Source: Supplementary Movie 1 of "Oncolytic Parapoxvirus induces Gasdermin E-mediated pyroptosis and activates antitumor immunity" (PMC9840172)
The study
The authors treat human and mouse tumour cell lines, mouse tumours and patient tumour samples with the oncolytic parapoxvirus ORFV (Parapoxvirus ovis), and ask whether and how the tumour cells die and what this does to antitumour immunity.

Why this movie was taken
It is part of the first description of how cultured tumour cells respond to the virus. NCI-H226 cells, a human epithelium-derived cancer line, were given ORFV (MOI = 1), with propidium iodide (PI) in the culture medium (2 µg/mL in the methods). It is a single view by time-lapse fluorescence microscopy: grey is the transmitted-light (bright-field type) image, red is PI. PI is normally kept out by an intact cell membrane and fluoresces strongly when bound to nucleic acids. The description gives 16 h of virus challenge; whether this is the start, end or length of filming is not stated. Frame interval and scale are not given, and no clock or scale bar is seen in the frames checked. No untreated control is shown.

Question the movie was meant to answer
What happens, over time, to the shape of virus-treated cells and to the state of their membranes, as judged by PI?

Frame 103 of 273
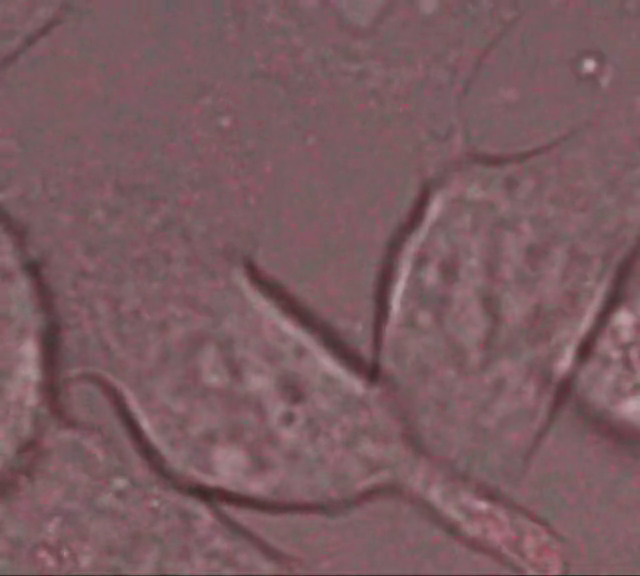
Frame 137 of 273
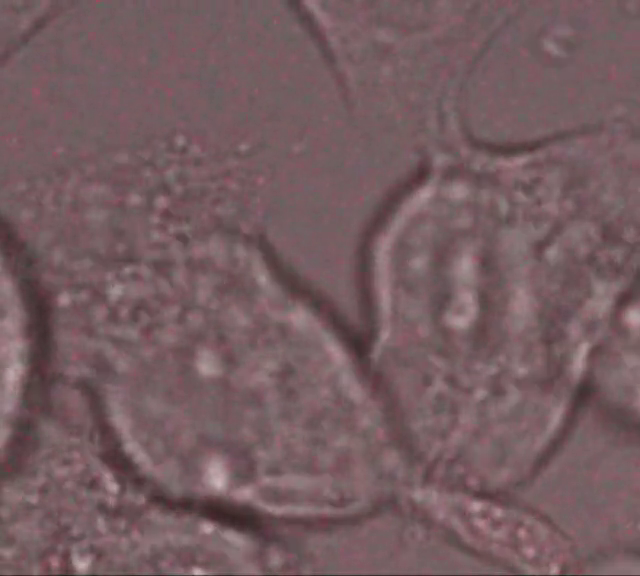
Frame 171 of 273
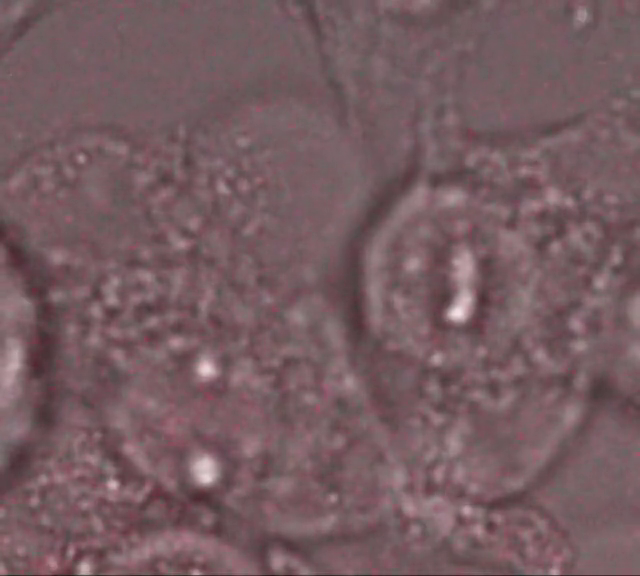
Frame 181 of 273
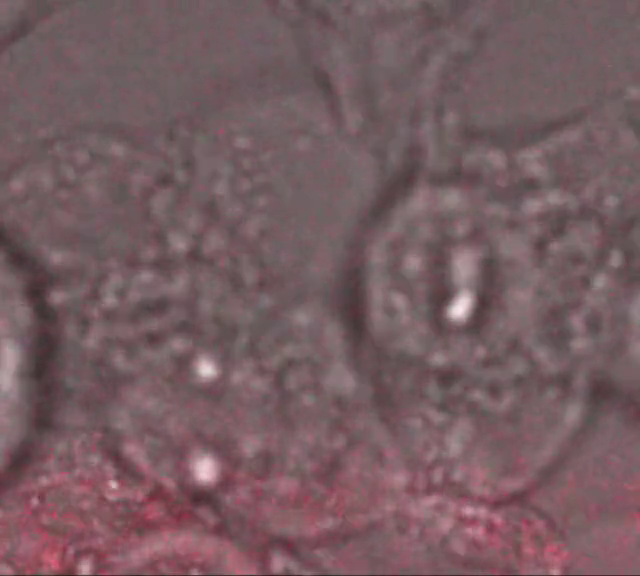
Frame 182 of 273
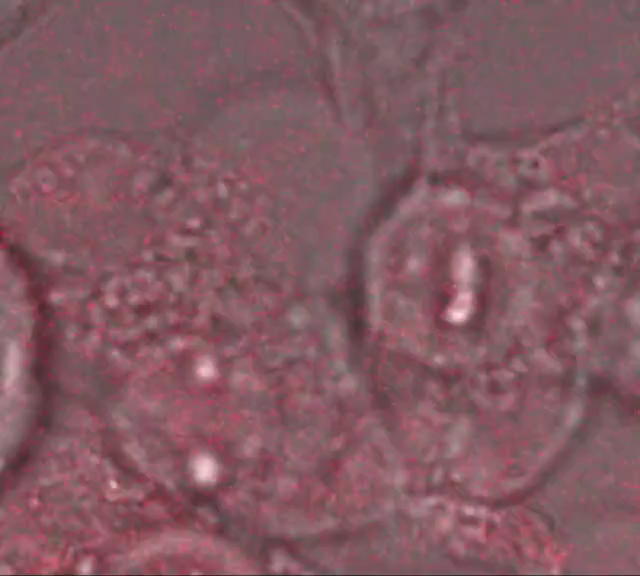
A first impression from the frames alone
Nucleolus-like bodies compact and brighten in both central cells before PI entry is detectable. Seen: diffuse pale patches become small, bright, sharp bodies between about frames 117 and 164 in two adjacent cells, as margins turn convex and before or just as PI rises. Established: poxviruses replicate in the cytoplasm, and nucleolar stress can condense nucleoli. Inference: a nuclear change may come before the membrane leak, giving an early label-free marker of commitment. A nuclear swelling or optical explanation (diluted nucleoplasm, rounding, focus) is equally open.

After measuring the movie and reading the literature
Nuclear bodies sharpen as infected cells swell
In two of two virus-treated tumour cells that could be followed, pale patches in the probable nuclei became small, bright spots before a red dye visibly leaked in, but the rest of each cell changed contrast over the same period, so this may be a by-product of swelling and rounding.

The tests that would settle cause and identity - a nucleolar marker, focus stacks, untreated cells and a swelling control - are absent from this paper's movies. What can be counted is three bodies in two neighbouring tumour cells.

Each body is a pale patch from early on. Between frames 110 and 165, as the cells swell, contrast rises three- to five-fold and apparent area falls 1.7- to 3.3-fold in three of three. Half the gain is reached at frames 131-142 and nine tenths at 153-156. No splice falls in that window. The observation holds.

They are probably nucleoli. After dye entry the rod in the right cell is a dye-poor slot inside the stained nucleus; the pair in the central cell lie within the nuclear ring and notch the stained disc. Near-saturated red weakens this.

The order against membrane leak is right but soft. The dramatic reddening at frame 182 is partly a change in the red channel, since background and old debris brighten together. Weak nuclear dye is already measurable at 156-157, and a straight line through it reaches zero near 148-149. The bodies are half changed before that, but nearly finished as measurable dye arrives. Debris signal had faded by frame 140, so an earlier small leak could be missed.

The claim of an early nuclear marker is not supported. Cytoplasmic graininess reaches half-rise before or with the bodies in three of three comparisons. The order is not uniform: the lower body's first rise is three to four frames ahead of its cytoplasm, and one central region of cytoplasm does not become grainier. Blur of the late image reproduces much of the earlier appearance in two bodies, but overpredicts the rod's contrast about two-fold. Background is steady, yet some upper-field edges sharpen and a fixed process gains up to a third in graininess, so modest focus change is not excluded. My inference is rounding and swelling that alter focus and refractive index, perhaps with some true compaction.

The paper describes swelling, bubbles and dye entry only. Figure 1e shows an unlabelled dark body in a swollen cell of this line; if the same structure, its reversed contrast underlines focus dependence. The other movie begins too late. The nearest paper opened times nuclear rounding to dye entry in macrophage pyroptosis; label-free nucleolar compaction is known under energy loss. What remains new is a timing in two uncontrolled cells: a modest lead.

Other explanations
1. True nucleolar compaction (25%). For: area falls in 3 of 3 bodies; ATP depletion or transcription block makes nucleoli round and compact (PMC6679011). Against: blur reproduces most of it in 2 of 3 bodies; no marker or z-stack.
2. Stage refocus (a minor part of the 65%). For: upper-field edges sharpen (topcell edge 29 to 50, upper line 23 to 50, f105 to f165), the fixed process gains graininess (6.6 to a maximum of 9.0), and one dark cell margin weakens (73 to 54). Against: empty background does not change (about 2) and gains are unequal. A modest focus change is not excluded.
3. Not nucleoli: vacuole, droplet or condensed chromatin (10%). For: Lw sits at the edge of the PI disc. Against: the rod is enclosed by PI-positive nucleus yet PI-poor, whereas condensed DNA should be PI-bright.
4. Leak already under way but masked. For: PI-positive debris falls to 7 at f140 and triples at f182; ion leak would not be seen by PI. Against: extrapolated zero is f148-149, after the half-rise, but this assumes linear uptake.
5. Display artefact. Against: no jump in the window, gradual change over about 40 frames.

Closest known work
NEAREST OPENED: PMC6294780 (passages read): macrophage pyroptosis; nuclear rounding and condensation occur with Sytox entry and are late. Same: nuclear change timed against a leak dye. Differs: Hoechst, GSDMD; no nucleolar passage returned. Left as new: the timing of label-free contrast in nucleolus-like bodies against PI, in 2 cells.
PMC6679011 (passages read): label-free refractive index of HeLa nucleoli; round and compact with larger index difference after ATP depletion or transcription block; hypotonic medium lowered index and slightly raised nucleolar volume. Same: label-free compaction is known. Differs: no lytic death, no virus.
PMC6994697 (passages read): quantitative phase of lytic death with PI; low cell density before rupture, no significant nuclear shrinkage; no nucleolar passage returned.
PMC11169520 (passages read): holographic detection of drug-altered nucleoli; not death.
PMC6648358 (passages read): hypo-osmotic stress silences nucleolar transcription.
PMC11174527 (passages read): holographic tomography of cell death; nucleolus visible in normal cells.
PMC9385865 (search abstract only): CX-5461 makes nucleoli compact and spherical.
PMC8303250 (search abstract only): viruses and the nucleolus, review.

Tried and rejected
PI onset at f182: rejected, as a gain-like step occurs there and weak nuclear PI is measurable from f156. Body area before f105: segmentation unreliable. Left-margin dark-edge tracker: jumped between edges, not used. 'Empty' patch and background onset times: their total change is at most 1 grey level, so meaningless. Body measurements after f181: altered by the red overlay, not used for compaction. Other nuclei: by eye, none shows clear bodies before and after, so the count stays at two cells.

